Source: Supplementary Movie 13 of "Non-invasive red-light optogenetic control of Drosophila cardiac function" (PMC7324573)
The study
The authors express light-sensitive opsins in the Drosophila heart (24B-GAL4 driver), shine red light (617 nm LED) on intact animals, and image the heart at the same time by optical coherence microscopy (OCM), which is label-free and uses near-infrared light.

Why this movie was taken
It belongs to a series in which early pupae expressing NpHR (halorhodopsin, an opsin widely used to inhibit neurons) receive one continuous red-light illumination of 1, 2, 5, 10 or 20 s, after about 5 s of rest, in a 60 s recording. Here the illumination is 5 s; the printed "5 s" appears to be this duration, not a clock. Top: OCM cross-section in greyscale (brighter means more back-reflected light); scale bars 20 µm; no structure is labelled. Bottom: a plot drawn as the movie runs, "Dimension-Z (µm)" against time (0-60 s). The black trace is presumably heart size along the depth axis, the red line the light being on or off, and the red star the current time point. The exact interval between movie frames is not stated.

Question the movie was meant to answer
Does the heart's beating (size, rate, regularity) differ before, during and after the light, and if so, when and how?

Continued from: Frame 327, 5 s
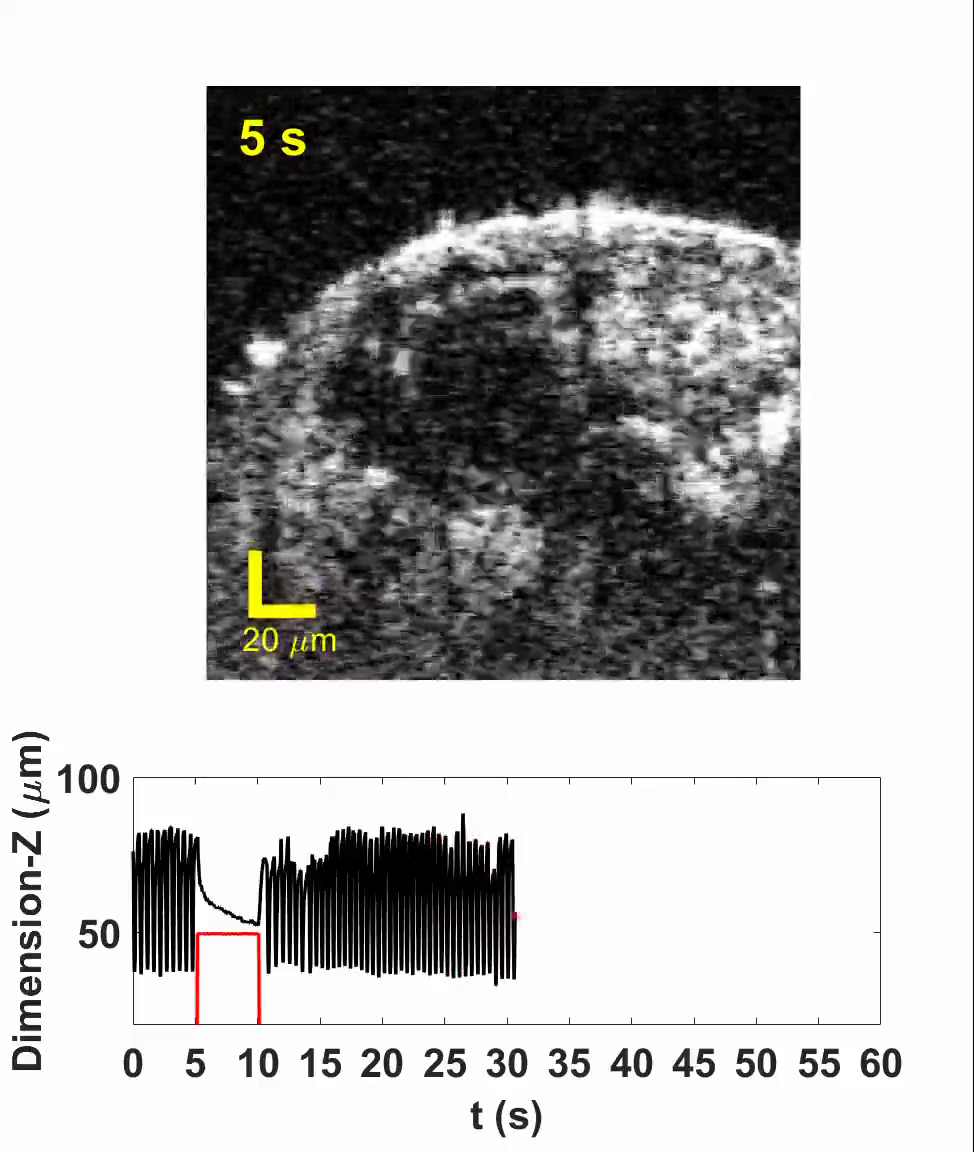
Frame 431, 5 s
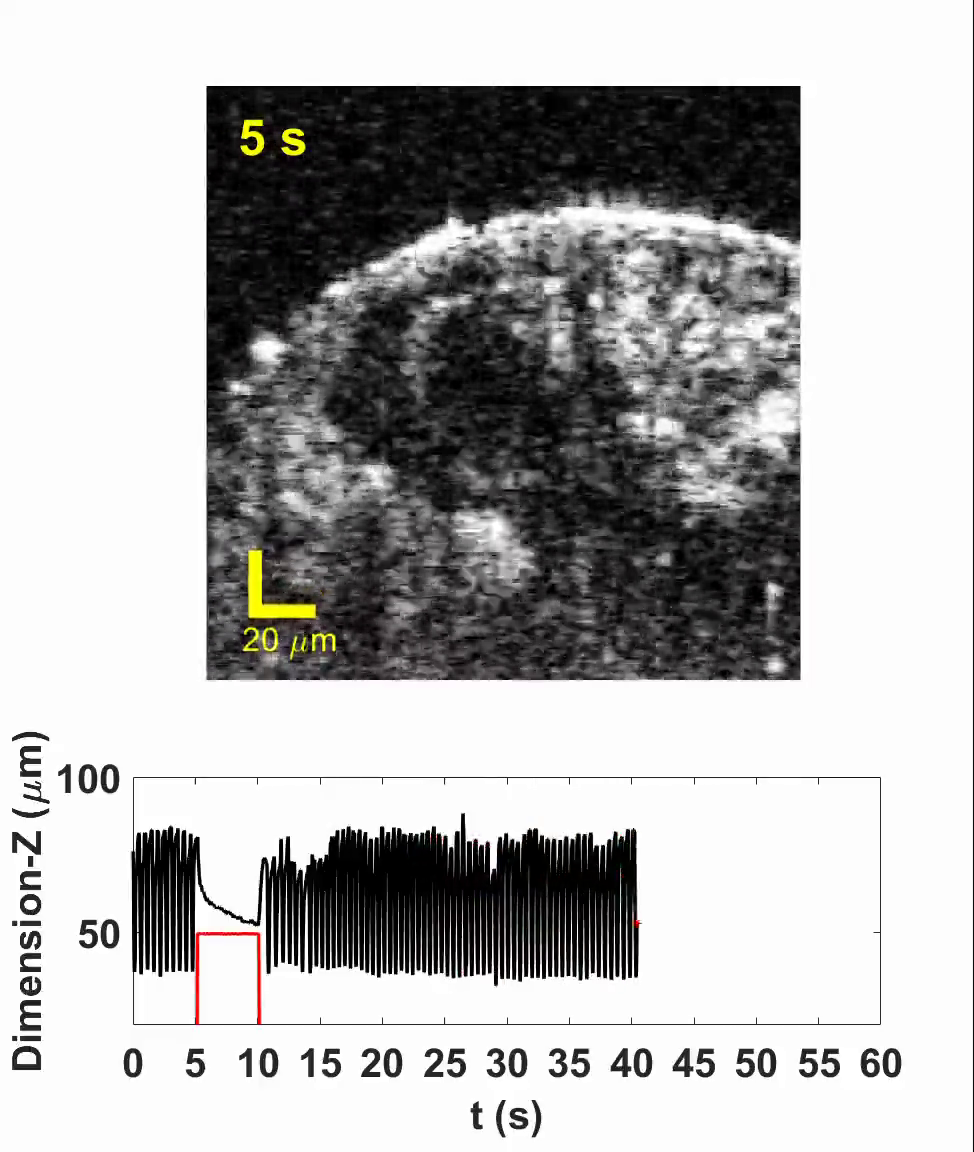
The heart has held an even rhythm through another 10 s without a pause, and its rate is still settling toward rest. Beats have eased from about 2.05 to about 2.0 per second, just above the pre-light 1.9, so about 30 s after light-off the pacemaker still shows a small after-effect of the pulse. Nearly every squeeze reaches about 35-36 µm, so calcium entry and myofibril shortening are probably much the same from beat to beat.

Filling has steadied too. Peak depth was about 83 µm near 32 s, eased to about 78-82 µm, and has just returned to about 83 µm, with none of the drops to 70 µm seen before. That supports reading the irregular filling as a passing fluctuation.

The heart is in mid-beat now at about 53 µm, its wall visible on both flanks of the lumen beside a dark, probably pericardial, space. The neighbouring tissue nudges in and out with each beat and shows none of the sustained withdrawal of the arrest, so that larger shift belonged to the light.

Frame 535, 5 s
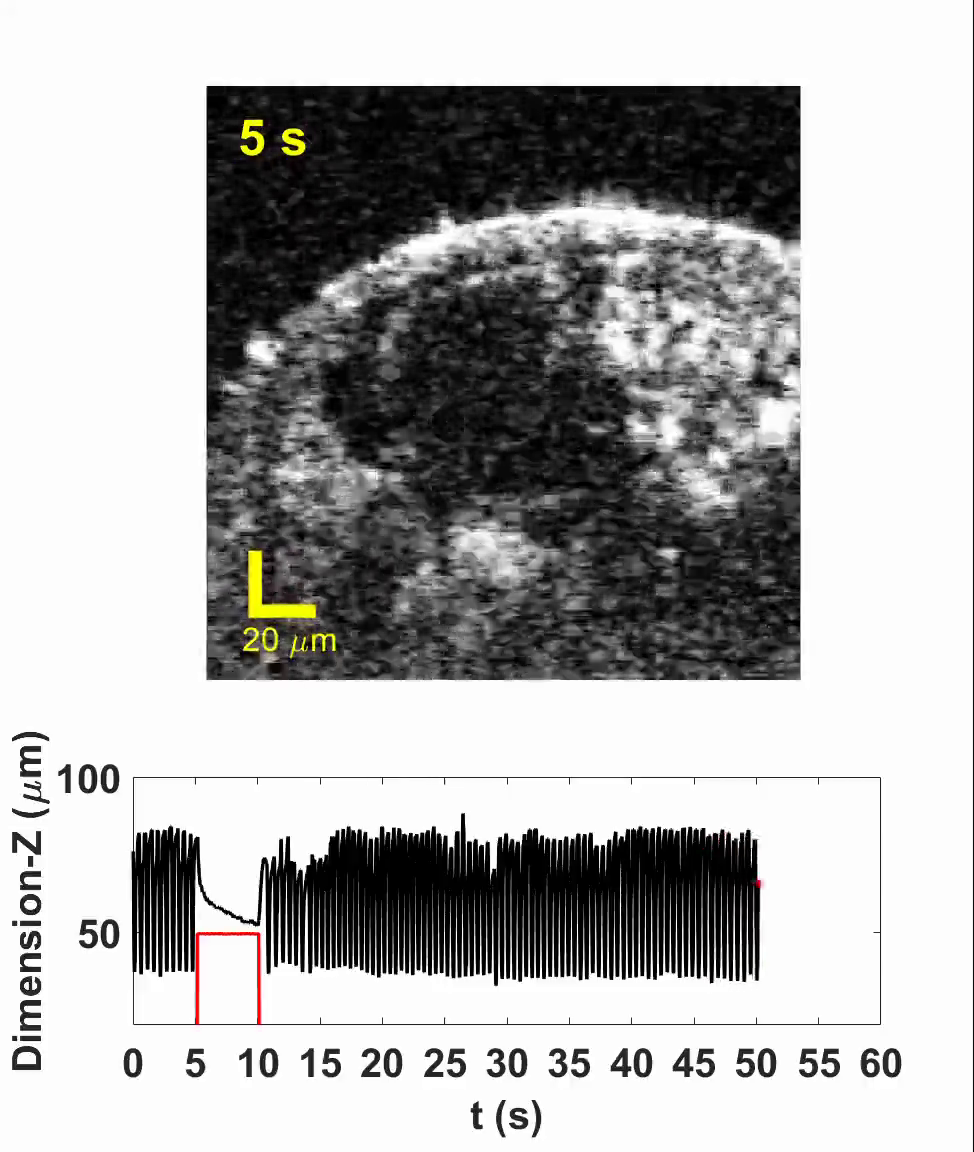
The heart is still beating without a pause about 40 s after light-off, and its rate has now come all the way down to rest. Beats slowed from about 2.0 per second near 40 s to about 1.9 per second, the pre-light value, so the overshoot took some 35 s to fade and no delayed arrest or undershoot has followed. Contractions empty the tube to about 34-36 µm, so cardiomyocyte shortening looks intact.

In the latest beat the wall drew into a thick, nearly closed ring around a small lumen, with dark, probably pericardial, space beside it. As the heart refills, now at about 66 µm, the ring opens and thins, as expected when the myofibrils let go. That thick ring is what the arrested heart lacked, which supports reading the arrest as relaxed.

Peak depth held near 83-84 µm until about 46 s, then varied between about 80 and 84 µm. Similar small swings came earlier, so filling probably drifts slowly with venous return or suspension tension rather than having settled for good. The 5 s baseline is too short to show whether this drift preceded the light.

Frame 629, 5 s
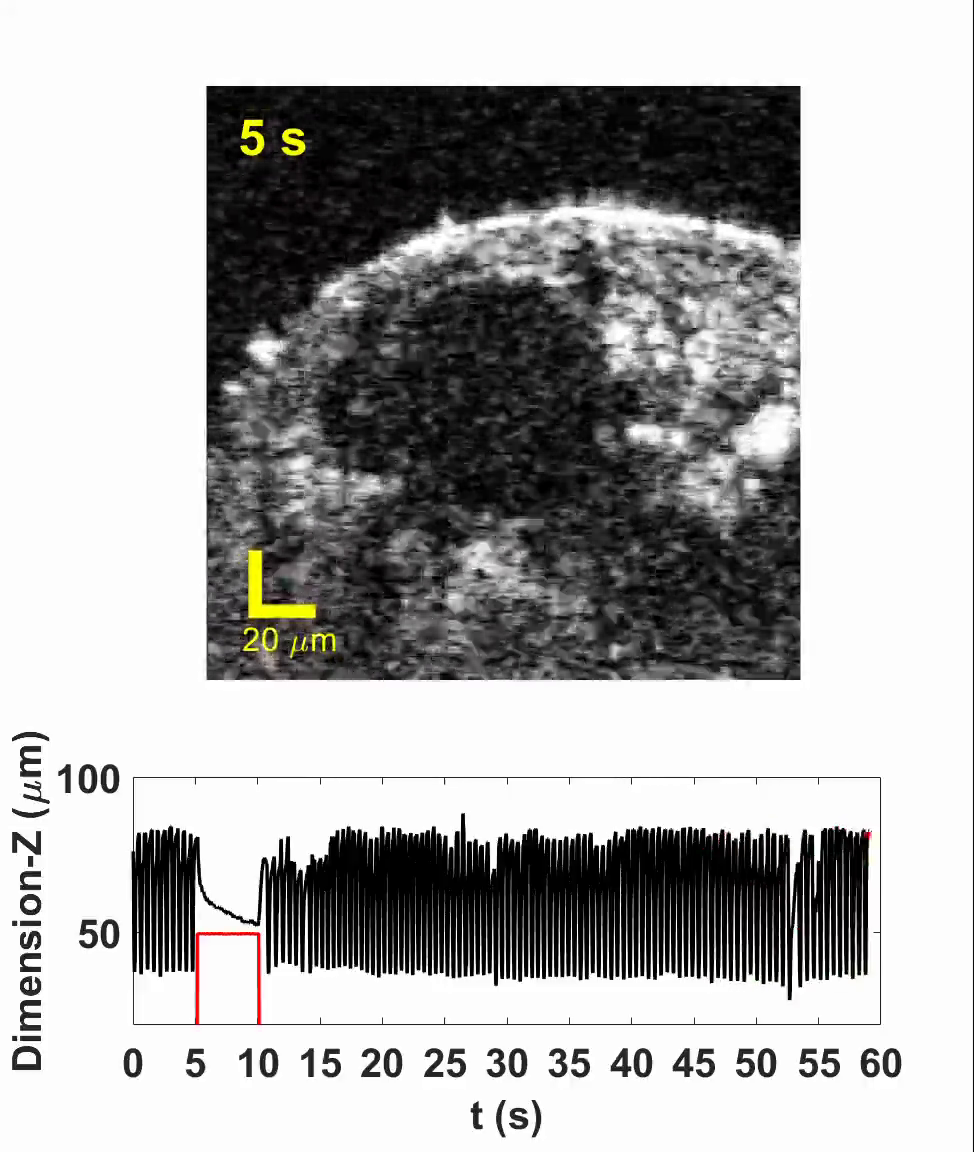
The heart has just passed through a brief rhythm disturbance and is beating regularly again, now near full diastole at about 82 µm with a wide lumen. Regular beats continued to about 52.2 s. The next squeeze came slightly late rather than early and went unusually deep, to about 28 µm. The tube then refilled slowly to only about 72 µm, and the following squeeze came about 0.8 s after the deep one. A few beats spaced about 0.55 s followed until about 55 s, one with interrupted filling.

Since then the cardiomyocytes have emptied the tube to about 35-37 µm and let it refill to about 83 µm, at about 1.9 beats per second. That matches the rate before the disturbance and before the light.

Adult fly hearts are known to alternate between forward and backward beating [PMC12965717], so this may be such a switch, if it occurs at this age; one cross-section cannot show flow direction, and the unchanged rate gives no sign of a new pacemaker. Because the deep squeeze was not premature, an early extra beat is unlikely. The body surface holds still, so no large body movement is evident, though a smaller local one could explain it. About 42 s after light-off, with the rate already back to rest, a delayed NpHR effect seems unlikely.

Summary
The early pupal heart is a muscular tube whose cardiomyocytes are known to pace themselves: depolarization admits calcium, the wall squeezes hemolymph onward, then relaxes and refills. From 0 to 5 s it beat very regularly at about 1.9 per second, its depth swinging between about 37 and 84 µm. When the light came on at about 5 s, beating stopped near diastole, presumably because NpHR's chloride pumping held the cardiomyocytes below threshold. The tube did not keep its diastolic shape: its ventral wall rose, depth fell quickly to about 65 µm and crept to about 53 µm by 10 s, while side-to-side width first grew and then returned to about its diastolic value. Dark spaces opened below the heart and around the neighbouring tissue. After light-off depth rebounded to about 74 µm and the first full squeeze followed within about a second. Beats were slow and unevenly filled at first, then faster than baseline, about 2.2 per second from about 15 to 25 s, and eased back to about 1.9 per second by 45-50 s. One very deep squeeze, to about 28 µm, and a few irregular beats came at about 52.5-55 s, after which the resting beat resumed.

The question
The movie answers this clearly for this animal. Before light the beat is regular, at about 1.9 per second (frames up to 5 s). During light the rate is zero for essentially the whole 5 s; the heart looks relaxed, with a thin wall and about diastolic width, but loses depth (frames and trace from 5 to 10 s). After light, beating returns within a second, at about 1.75 per second until about 13 s with shallow filling. The rate then overshoots by about 15%, to 2.2 per second, and takes until about 45 s to settle, while diastolic size is back by about 16 s. The late irregularity (trace at 52.5-55 s) cannot be tied to the light. Attribution to NpHR is only partly answered, because this movie has no opsin-free control and shows one pulse in one animal.

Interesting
First, the heart rate overshoots after release and decays over some 30 s. In the companion recordings the peak grows with light duration: about 2.1 per second after 1 or 2 s of light, 2.3 after 10 s and nearly 2.5 after 20 s, against resting rates of 1.8-2.0. That suits a load that accumulates during pumping, such as chloride inside the cardiomyocytes or potassium outside them; halorhodopsin leaves a potassium surge in brain slices [PMC10400552]. I am confident of the overshoot, unsure of the cause. Repeating this with a proton pump, which loads no chloride, with chloride and voltage imaging, would test it.

Second, the silenced heart flattens instead of holding its tall diastolic oval, then slowly loses area, and regains depth at light-off before its first squeeze. Its preserved width argues against a held contraction. Full diastole may need pull from alary muscles, which 24B may also silence, and silenced body-wall muscle or pooled hemolymph may add to it. The shape change is clear, its cause a guess. Expressing NpHR only in cardiomyocytes or only in alary muscles would separate these.

Third, the rhythm breaks briefly at about 52.5-55 s. The deep squeeze was not premature and the rate was the same on both sides, so neither an extra beat nor a change of pacemaker is evident. Another early pupa of the study shows deep, slow beats before its light, so such breaks may be spontaneous. Long unilluminated recordings at two sites along the heart would show their natural frequency and any reversal.

